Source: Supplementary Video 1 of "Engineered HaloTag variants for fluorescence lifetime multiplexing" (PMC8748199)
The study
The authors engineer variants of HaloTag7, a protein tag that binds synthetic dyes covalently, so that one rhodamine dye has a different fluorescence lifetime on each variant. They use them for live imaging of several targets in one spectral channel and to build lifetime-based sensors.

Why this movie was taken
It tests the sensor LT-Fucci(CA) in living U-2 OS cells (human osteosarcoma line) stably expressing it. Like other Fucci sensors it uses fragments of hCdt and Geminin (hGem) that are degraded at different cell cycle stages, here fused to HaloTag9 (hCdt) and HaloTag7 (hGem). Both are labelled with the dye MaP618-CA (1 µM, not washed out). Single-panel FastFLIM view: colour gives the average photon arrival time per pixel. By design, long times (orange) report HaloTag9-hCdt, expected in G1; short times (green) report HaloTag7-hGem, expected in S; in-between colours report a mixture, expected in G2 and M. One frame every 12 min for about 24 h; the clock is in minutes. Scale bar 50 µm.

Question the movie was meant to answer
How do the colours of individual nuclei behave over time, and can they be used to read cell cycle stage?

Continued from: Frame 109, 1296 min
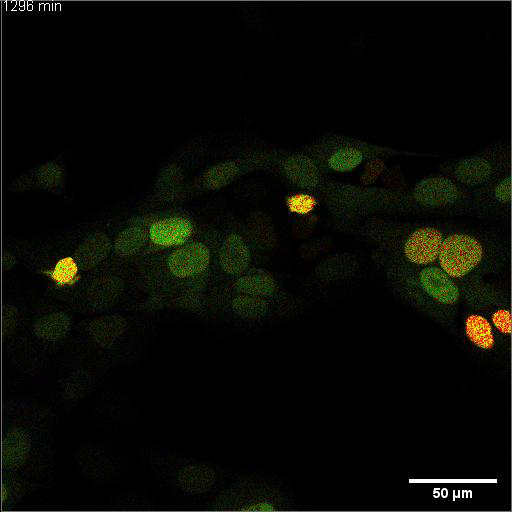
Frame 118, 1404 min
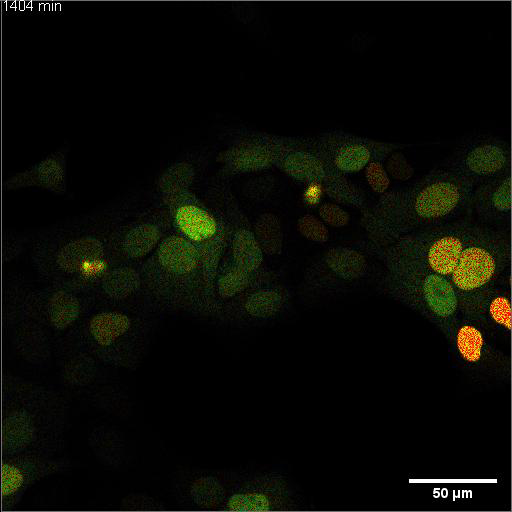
Another cell on the right probably passes from S phase into G2. Its nucleus, above the touching mixed pair, is short-lived at 1296 min, then brightens and reaches a mixed lifetime by about 1392 min, while the hGem-holding nucleus below the pair stays short-lived. Rising signal without a division fits HaloTag9-hCdt returning alongside hGem as CRL4-Cdt2 activity ends. A lower-left nucleus makes a similar change, more than doubling its signal as its lifetime becomes mixed. The mixed pair remains undivided, consistent with a long G2.

The two collapsed cells shrink into ragged, speckled remnants by 1344–1368 min, then to bodies roughly 5–12 µm wide, with no daughters. This strengthens the case for death, probably apoptosis, over mitosis.

The right-edge daughters move apart and stay strongly long-lived, as expected in G1. The two small, dim nuclei near the upper remnant, daughters of the short-lived cell that lost its nuclear border at 1140 min, brighten at long lifetime; they are probably G1 sisters accumulating hCdt. The dim pair beside the upper short-lived cell brightens in the same way.

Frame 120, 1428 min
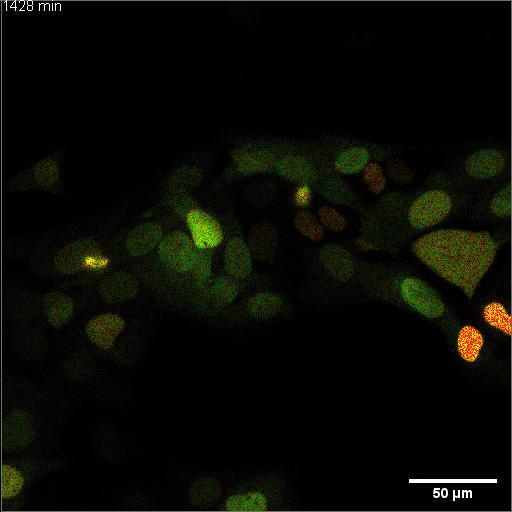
The touching mixed-lifetime pair probably enters mitosis as one binucleate cell. Both nuclei are intact at 1404 min; by 1416 min both borders have vanished and mixed-lifetime sensor fills a single continuous cell body, as expected when CDK1 activity breaks down two nuclear envelopes in shared cytoplasm. By 1428 min this body has lost about a third of its area and become a sharply edged triangle roughly 45 µm across, with a thin process at one corner, consistent with early mitotic rounding as adhesions are released. The sensor looks somewhat shorter-lived than it did in the nuclei, perhaps because cytoplasmic hGem now mixes in. The long G2 reading is therefore supported, although chromosomes and daughters are not visible, and earlier leaky cells never divided.

As this cell retracts, the hGem-holding neighbour elongates and shifts away, its lifetime still short. The mixed nucleus above stays intact, consistent with G2, and the right-edge daughters remain long-lived in G1.

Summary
Two ubiquitin ligases alternate in these cells. From other work, CRL4-Cdt2 destroys the hCdt fragment during S phase, and APC/C-Cdh1 destroys hGem from late mitosis through G1. At 0 min, about a dozen nuclei were bright and long-lived, most likely G1 cells holding HaloTag9-hCdt. From about 192 min they dimmed and shortened in lifetime one by one, often over 30–60 min, as expected when hCdt is cleared at S-phase entry. By 900 min almost all remaining compact nuclei were short-lived or mixed.

On the right and lower left, several nuclei later brightened and became mixed (about 936–1404 min), consistent with hCdt returning in G2. Cells divided on the left (216–276 min), at the bottom (336–360), beside the upper short-lived cell (1092–1152), at the right edge (1140–1188) and, probably, beneath the upper leaky cell (1140–1200), leaving long-lived daughters; a very faint ring cell probably divided from 876 min. The first two sets of daughters kept hCdt for about six and five hours, then lost it. By 1428 min the touching mixed pair had lost both nuclear borders, probably entering mitosis as one binucleate cell. Two cells with leaky nuclei collapsed after about 1272 min.

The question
The movie largely supports reading stage from lifetime, cell by cell, but no cell is followed securely round a whole cycle. Long-to-short switching is clearest, repeated in many nuclei between 192 and 900 min while neighbours held. The switch to long lifetime at division recurs in several cells; at the right edge it took about 24 min. The longest sequence is on the left: a mixed nucleus divided, its daughters stayed long-lived for nearly six hours, then both lost hCdt together. S-to-G2 is weaker, resting on gradual lengthening with rising signal in a few nuclei. Without a replication marker or DNA content, the stages remain inferred. Lifetime alone can also mislead in dim, noisy nuclei, leaky cells and dying cells, so history, brightness and nuclear integrity are needed too.

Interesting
First, three cells (the upper one, one beside the cluster and one on the right) stayed short-lived for about 24 h, and many cells that lost hCdt had not divided by the end. In HeLa Fucci(CA) cells, nearly all are in S phase 12–14 h after mitosis and about 40% are in G2 by 20 h (PMC7705701), so this looks long. It could mean slow replication or stress; CRL4-Cdt2 also degrades Cdt1 after UV damage (PMC3460910), so hCdt loss need not prove S phase. Confidence is moderate. EdU, fluorescent PCNA and γH2AX, with reduced light and dye doses, would test it.

Second, two cells lost nuclear retention gradually: cytoplasmic sensor rose from about 190 and 410 min, the borders failed near 312 and 612 min, and collapse followed many hours later. A sensor-filled cell in the companion LT-Fucci(SA) movie also shrank to a small remnant. Envelope rupture or early death signalling might cause the leak. Collapse is clear; apoptosis and its link to leakage are less certain. An independent NLS reporter, a cGAS reporter and a caspase reporter or inhibitor would help.

Third, the touching pair lost both nuclear borders within 12 min, suggesting shared CDK1 activation in one cytoplasm. Binucleation is probable, not proven. Membrane and histone markers, with a CDK1 activity sensor, would show whether it is one cell and how it divides.

